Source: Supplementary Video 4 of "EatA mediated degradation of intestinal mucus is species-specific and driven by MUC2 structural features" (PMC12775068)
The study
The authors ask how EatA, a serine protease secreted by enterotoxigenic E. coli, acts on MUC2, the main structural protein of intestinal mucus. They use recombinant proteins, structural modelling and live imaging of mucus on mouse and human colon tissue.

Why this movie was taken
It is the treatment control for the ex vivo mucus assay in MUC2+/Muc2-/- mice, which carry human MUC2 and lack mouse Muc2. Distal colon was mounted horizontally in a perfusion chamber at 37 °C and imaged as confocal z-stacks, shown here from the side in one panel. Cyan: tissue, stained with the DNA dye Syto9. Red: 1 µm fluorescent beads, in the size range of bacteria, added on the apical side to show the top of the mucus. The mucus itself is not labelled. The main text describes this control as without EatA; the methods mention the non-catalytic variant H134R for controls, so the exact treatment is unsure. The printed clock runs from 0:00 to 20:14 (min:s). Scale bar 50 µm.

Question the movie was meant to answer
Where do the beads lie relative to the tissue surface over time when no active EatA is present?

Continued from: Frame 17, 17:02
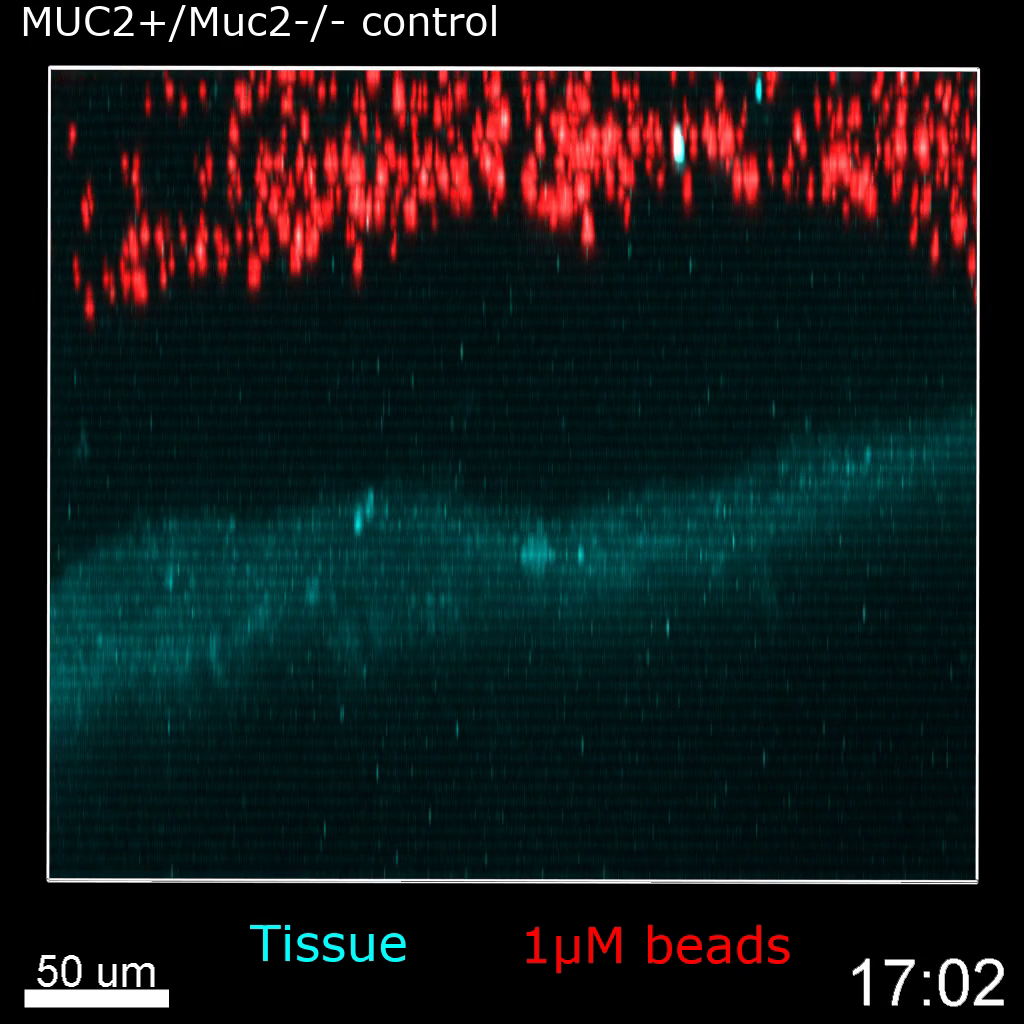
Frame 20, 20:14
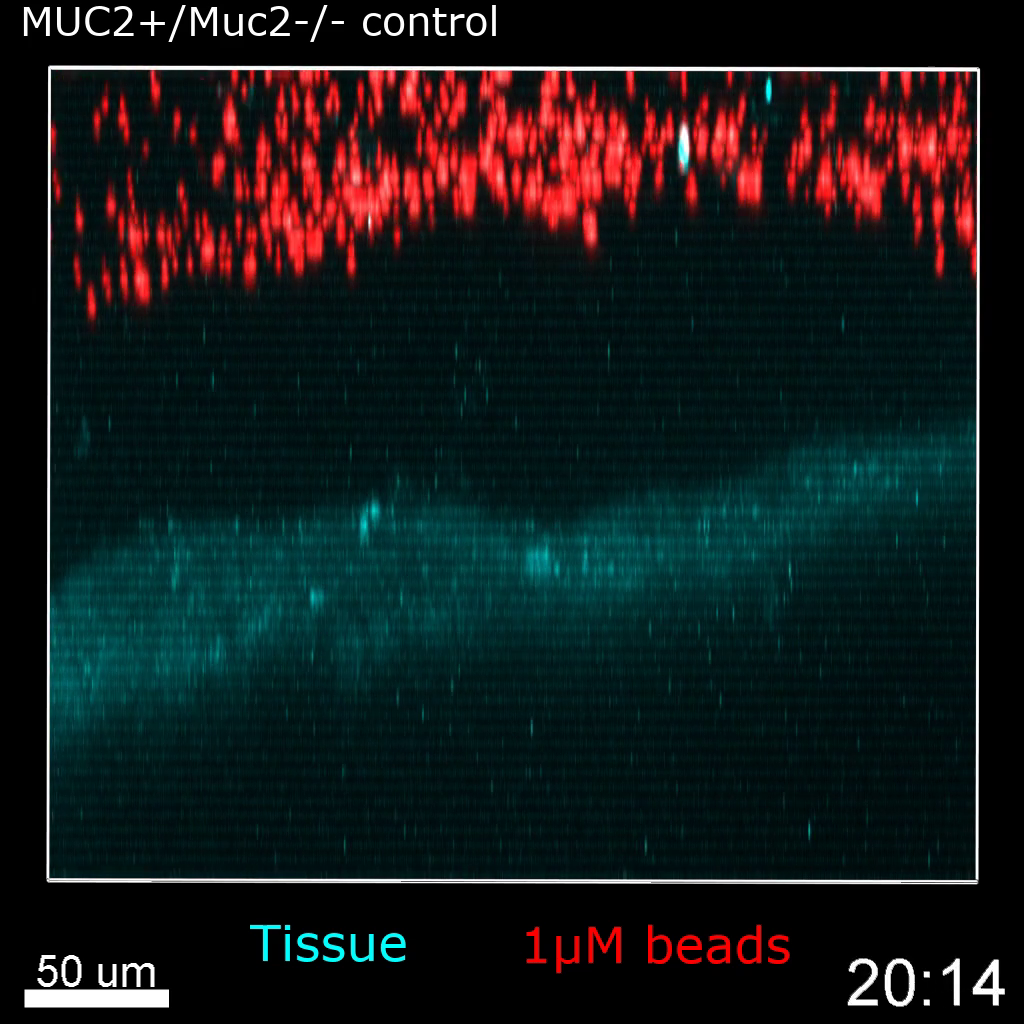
The MUC2 barrier is still closed at 20 minutes, and the bead-free zone deepens slightly as the mucosa reverses its long rise. Tissue landmarks sink gradually by about 1.5–2 µm, whereas the central bead cluster and the isolated low bead stay almost level, so the zone gains about 2 µm. The tissue supplies nearly all of that gain, which fits relaxation of the mounted colon, with the gel stretching or filling in behind it, better than secretion pushing beads outward.

Gel motion remains uneven: the central cluster shifts slightly sideways with the tissue, the isolated bead shifts the opposite way, and a low bead near the right edge sinks with the mucosa. The deepest bead at that edge is no longer seen there and may have left the view. Higher beads still rearrange, while the lowest beads now keep their places from frame to frame better than at the start, as settled and trapped beads would.

Over the whole movie, front beads follow the gel's deformation without advancing to the epithelium, and the zone ends slightly deeper than it began. Without active EatA, human MUC2 therefore appears to keep bacteria-sized particles out for 20 minutes.

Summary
The MUC2 gel keeps bacteria-sized beads off the distal colon epithelium throughout the 20 minutes. Goblet cells are known to secrete MUC2 as a polymeric network; here its extent is inferred only from where the beads stop. At 0:00 the bead-free zone is roughly 85–90 µm deep beneath the central front and thinner at the right margin.

The mucosa rises about 30 µm, fastest before 7:27, probably through drift or relaxation of the mounted tissue, and sinks slightly after 17:02. The bead front follows it but not exactly. The zone first narrows, by about 6 µm on average between 0:00 and 5:19–7:27, because the tissue rises faster than the beads. It then widens by about 7 µm, most clearly between 10:38 and 13:50, when the mucosa is almost still, and ends about 2 µm deeper than it began.

The right margin narrows most, to about 35–40 µm at its deepest bead by 4:15, and partly recovers later. Beads gather just above the left half of the front while its far left thins higher up, as if settling onto the gel. The lowest beads become steadier and the front keeps its relief, so a soft gel that deforms without opening to 1 µm particles is the best reading.

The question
Without active EatA, beads stay well above the epithelium, roughly 80–95 µm away at the centre and at least about 35 µm at the right margin. No bead is seen crossing to the tissue. Frames 0:00, 7:27, 13:50 and 20:14 show this best, because tissue landmarks and the front can be compared directly.

The movie answers the positional question clearly for this field and these 20 minutes. In the paper's matching movie with EatA, beads that start tens of micrometres away end on or close to the tissue in many places by 20 minutes, so failure to settle is not a general property of the assay. The cause is still only partly explained here: mucus is unlabelled, the treatment is uncertain, and one field per condition cannot show how much tissues vary.

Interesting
1. Mucus may move outward inside the bead-free zone. A faint Syto9-positive body near the left edge rises about 55 µm from 0:00 to 20:14, some 10–16 µm more than the tissue beneath it and over 20 µm more than the beads above. Until about 8:30 it only keeps pace with the tissue; afterwards it pulls away by about 1 µm per minute, while the whole zone widens. A fainter central body does much the same but becomes hard to follow. Secretion or swelling at a rate below the roughly 2 µm per minute reported for mouse colon mucus (PMC11045866) would fit; recoil, cell migration or sideways entry could also explain it. Confidence is moderate for the motion, low for the cause. Track it in 3D with labelled mucus, with and without secretion inhibitors.

2. The mucus front has a lasting relief: the central downward bead cluster persists throughout. It might mark local secretion or gel stiffness. Confidence is high for persistence, low for cause. Map goblet cells and crypts beneath it, and track beads for microrheology.

3. The right margin could be a weaker site, since its narrowing exceeds that at the centre. Lateral bead movement is an equal alternative, so confidence is low. Image a wider volume and measure distance perpendicular to the mucosa.

